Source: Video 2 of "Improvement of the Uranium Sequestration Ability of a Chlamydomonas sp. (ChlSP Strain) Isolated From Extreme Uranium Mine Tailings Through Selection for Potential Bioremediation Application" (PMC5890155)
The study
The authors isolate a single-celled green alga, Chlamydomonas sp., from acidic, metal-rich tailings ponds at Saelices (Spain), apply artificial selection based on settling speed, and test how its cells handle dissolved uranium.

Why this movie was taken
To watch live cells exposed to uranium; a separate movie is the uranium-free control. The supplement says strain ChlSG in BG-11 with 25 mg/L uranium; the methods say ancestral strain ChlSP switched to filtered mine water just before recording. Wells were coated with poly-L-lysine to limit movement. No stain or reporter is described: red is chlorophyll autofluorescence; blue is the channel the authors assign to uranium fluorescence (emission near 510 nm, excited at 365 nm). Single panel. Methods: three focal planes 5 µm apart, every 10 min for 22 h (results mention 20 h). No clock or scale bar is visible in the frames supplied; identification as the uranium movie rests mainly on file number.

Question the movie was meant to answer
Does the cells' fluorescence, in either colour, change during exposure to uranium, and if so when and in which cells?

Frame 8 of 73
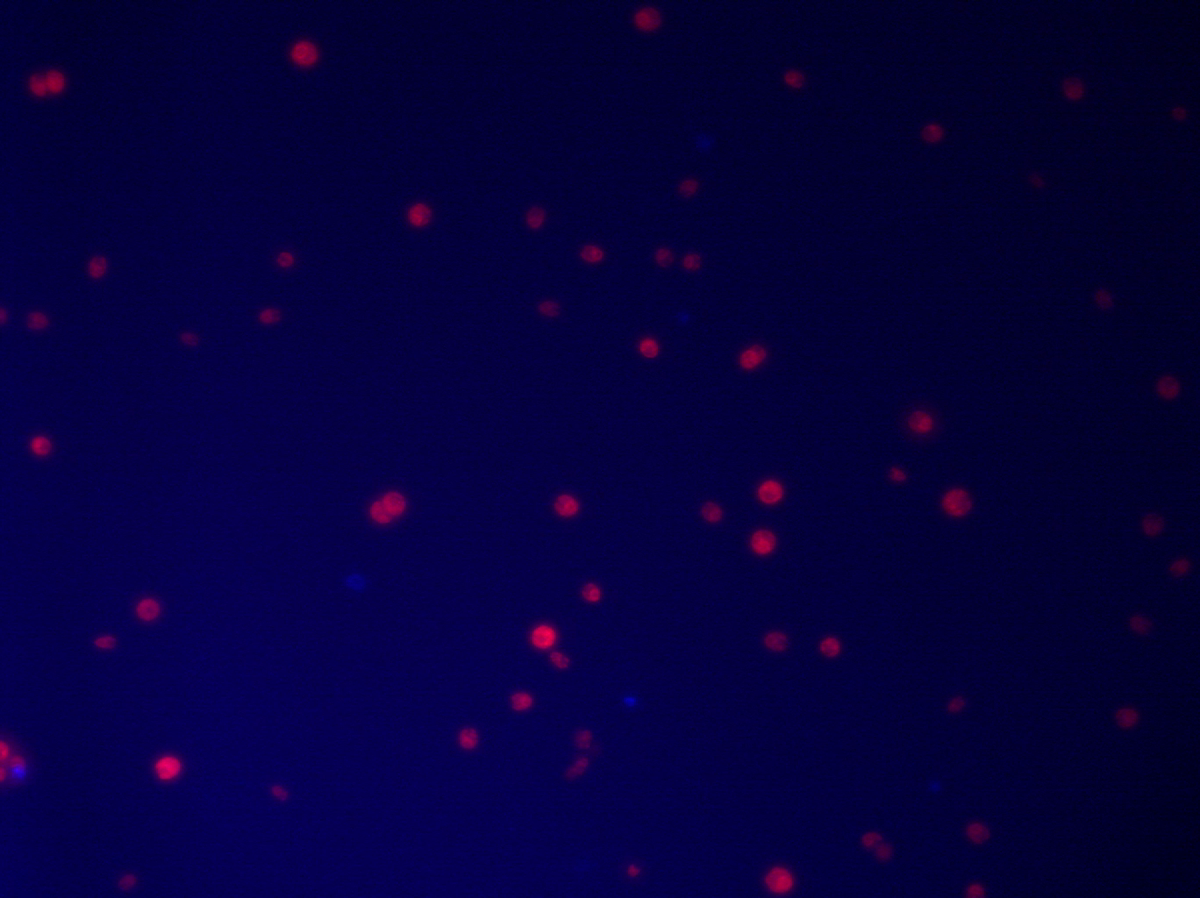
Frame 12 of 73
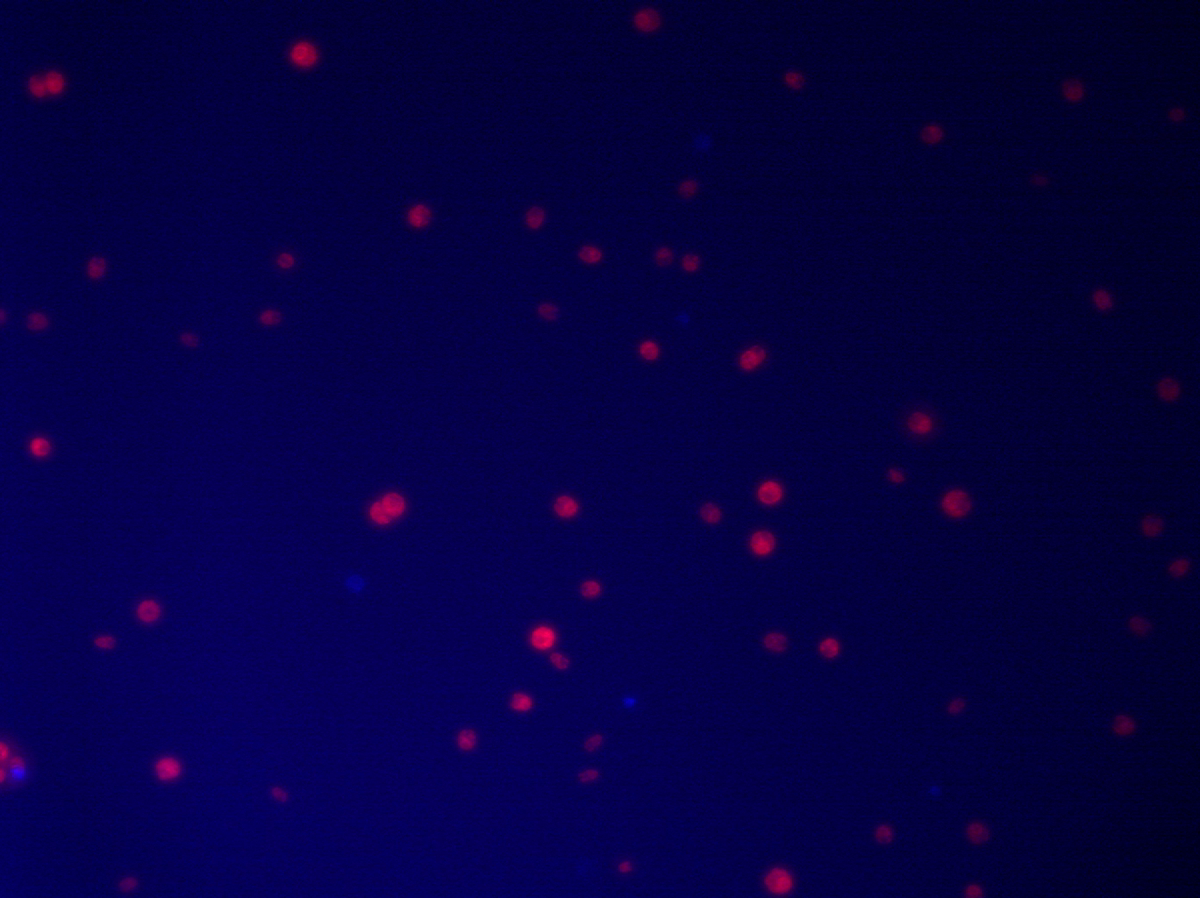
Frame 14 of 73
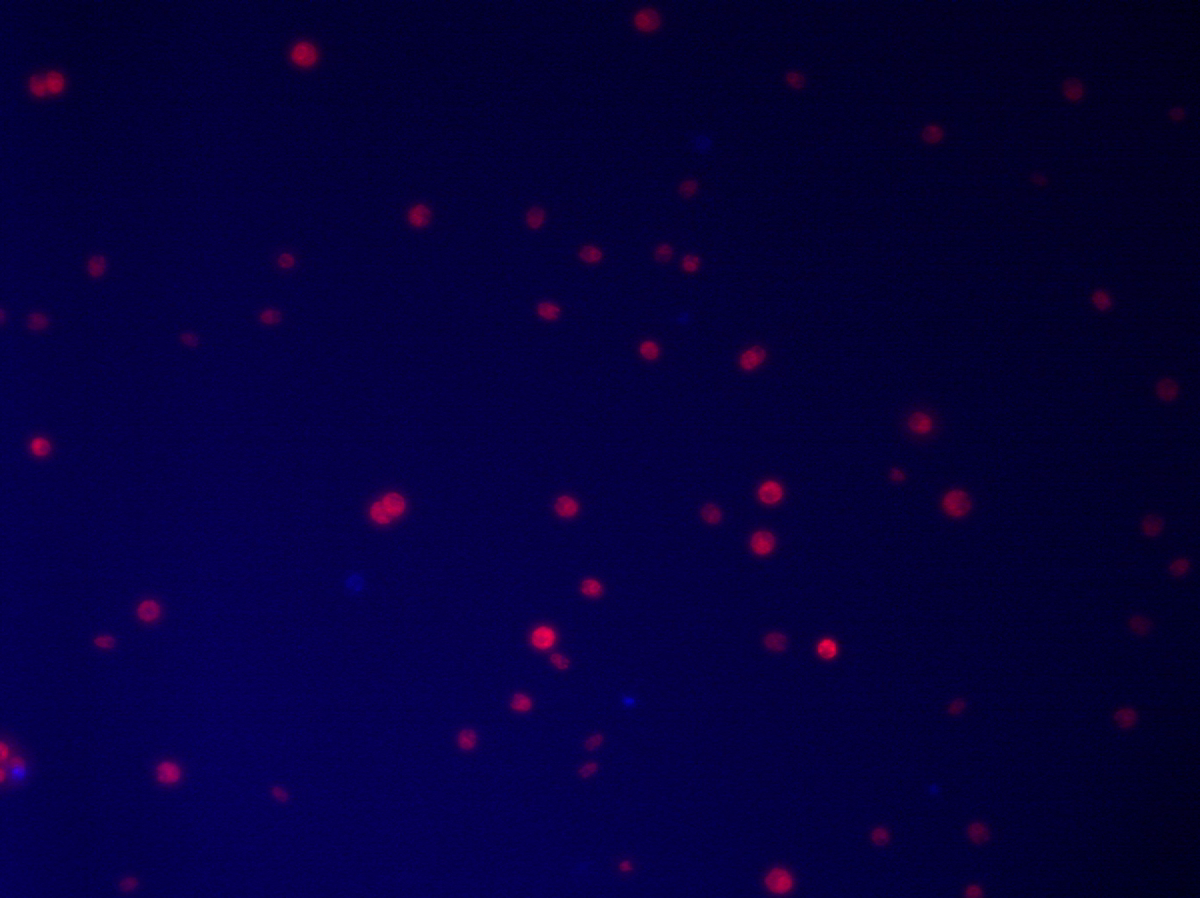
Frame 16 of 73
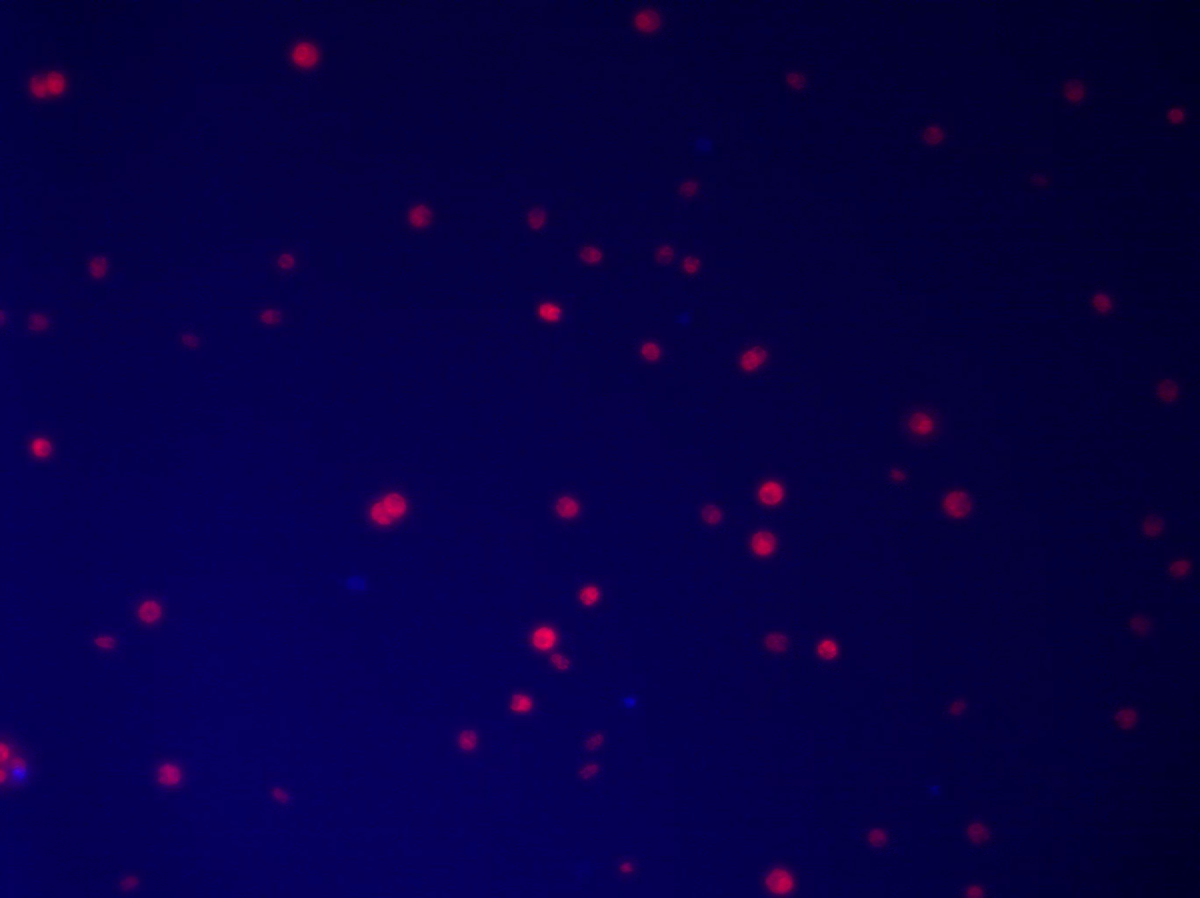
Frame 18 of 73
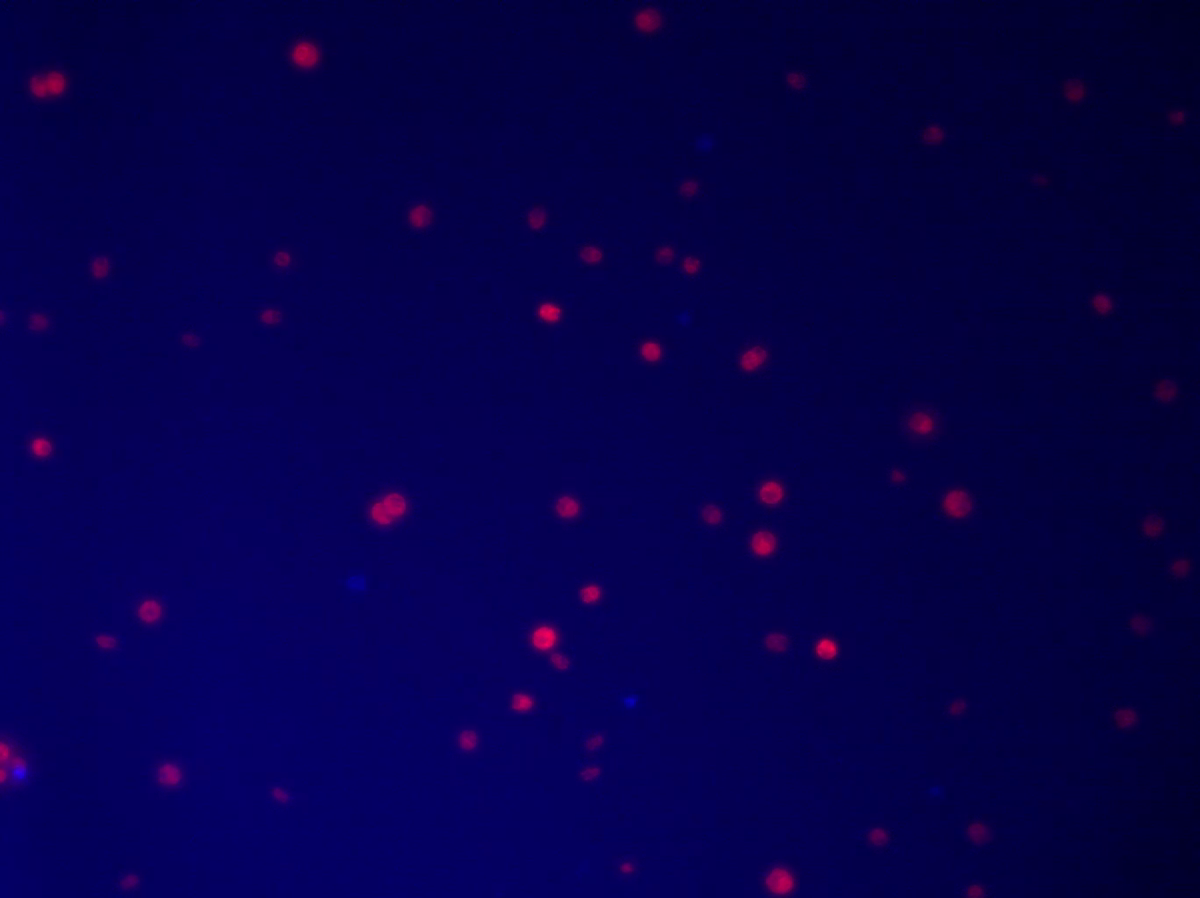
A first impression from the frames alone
Cells follow an ordered course: uranium-channel gain at or before a chlorophyll rise, then in many a slow chlorophyll fade. Seen: a lasting uranium-channel signal appears in a still-pigmented cell at or before a chlorophyll rise, and in many cells chlorophyll then fades while the other signal stays. The cell at the lower end of the central string looks mixed in both channels at frames 60-63, then brightens strongly in chlorophyll at 65. The flaring cell's left neighbour gains the uranium-channel signal at 26-28, brightens from 34 and fades after 44. This order excludes simple unmasking by pigment loss. The flaring cell and the cell above the brightest central one reach high chlorophyll signal without the gain, which argues against bleed-through. Established: blocked electron flow or lowered non-photochemical quenching can raise chlorophyll fluorescence yield. Inference: the chlorophyll flash is a stage of failing photosynthesis after the cell surface or interior has changed, not recovery. The gain is commoner here than in the uranium-free movie, but the channel cannot separate uranium from autofluorescence of a dying cell.

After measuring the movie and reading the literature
Blue glow precedes red flash in uranium-exposed algae
In one uranium-exposure movie, 24 of 58 tracked algal cells abruptly raised their chlorophyll light by more than half, and 22 of these gained a weak glow in the "uranium" channel first; the cause is untested, and no such step was found in the shorter cell tracks of the single uranium-free movie.

What cannot be settled comes first. There is one movie per condition, and no viability stain, PAM or emission spectrum. Why the cells change, and what emits the blue light, are therefore untested.

The paper plots a gradual exchange: chlorophyll light declines while 510 nm emission, taken as uranium, rises. Single cells do something sharper. Of 58 tracked cells, 24 show a clean chlorophyll rise above 50%, typically two-fold and within one or two distinct images, each at its own time. Blue contrast climbs over the preceding four or five images, from about 2 to 6 units, before red jumps. Blue came first in 22 of the 24, tied in one, and one had no usable gain. Without my hand exclusions it is 23 of 29, with one tie and five lacking gain; among all 36 rises above 30%, 25, with two ties and nine lacking gain. A stricter threshold finds blue first in 21 of 36, after in one, and no onset in 12. Simultaneous steps added to real quiet traces gave blue-first in 4.9%.

Timing and a bleed-through slope of 0.015 argue against crosstalk; red stays flat while blue rises, so pigment loss does not start the signal. Integrated and peak light rise together, which argues against focus.

The fade is weaker. Of 18 cells that stepped by frame 53, 13 end below half of peak, but four end at or above their pre-step level, and 17 of 22 non-stepping cells also dim. Blue does not always lead to a step: of 31 gaining cells, 24 step later, one at once, three earlier and three never. The first reader's 'high red without blue' cells are flickering tracks and weak evidence.

The uranium-free movie gave no red step in 435 opportunities, with 59 of 61 injected steps recovered, and no blue gain above 3.5 in 49 segments, though two above 2.5. Its tracks are shorter.

Asynchronous failure of photosynthesis is the best reading. Uranium-exposed C. reinhardtii in bulk has brighter, longer-lived chlorophyll fluorescence; the single-cell step and its blue precursor are what remain new. Non-viable cyanobacteria glow green without metal, and brighter red-free blue bodies are present without uranium here, so 'blue' need not be uranium. Acid or other metals also remain possible, since Methods and supplement disagree on the medium.

Next: align unmerged stacks to blue onset, with a membrane dye, single-cell PAM and emission lifetimes, in uranium and in uranium-free acidic metal water.

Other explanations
1. Unmasking by pigment loss: red is flat over the last five images before the step while blue rises, but had declined about 14% earlier and blue may creep with it; under 5% as main cause of onset.
2. Bleed-through or colour coding: slope 0.015, wrong timing; under 5%.
3. Focus, settling or rotation: integrated and peak light rise together, single-cell timing; about 7% as general cause, likely for flickering bright cells 2 and 5.
4. Detection bias: tested with real noise; 4.9% blue-first against 22 of 23 usable; under 3%.
5. Uranyl entry first, damage second: fits the order equally well; about 35%.
6. NAD(P)H build-up after a metabolic block, then over-reduction and higher chlorophyll yield: fits; about 20%, inside the autofluorescence share.
7. Acid, Zn, Cu or medium change instead of uranium: methods and supplement disagree on the medium; not excluded.
8. Phototoxicity: Methods describe a parallel control, which did not flare; low as sole cause, could sensitise.

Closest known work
Nearest: PMC9562223 (passages opened), uranium raises chlorophyll fluorescence intensity and lifetime in bulk C. reinhardtii, read as lower NPQ. Same: uranium, Chlamydomonas, brighter chlorophyll. New here: a single-cell abrupt step, preceded by a 510 nm gain.
PMC3247844 (passages opened): Synechocystis; red in viable, green autofluorescence in non-viable cells. Same: red/green exchange. Differs: end states, no flash or order.
PMC6943654 (passages opened): heat-killed Chlorella-like algae lose red, gain yellow. Differs likewise.
PMC5872063 (passages opened): copper bleaches C. reinhardtii; cites increases in other algae. No second-channel order.
PMC4931842 (passages opened): blue and green autofluorescence peak near death in C. elegans; animal parallel.
PMC9228868 (passages opened): paraquat-stressed algae, yellow/red stress index. Other hits read as abstracts only.

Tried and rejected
First step finder was misled by arriving or moving cells, replaced in a check. Hand exclusion could bias the count, so the order was redone without it: 23/1/0 with 5 lacking gain. Gaussian null (2.5% blue-first) replaced by real-noise null (4.9%). Cell 19 contradicts itself: blue at 19 by local change point, none by threshold, 59 (after its step at 33) over the whole track; cells 27 and 56 also lack a threshold onset. First control linkage had untested sensitivity, replaced in checks. Motility stop not seen; rim versus interior of blue not resolvable. Frame interval and which red filter is shown are unknown.

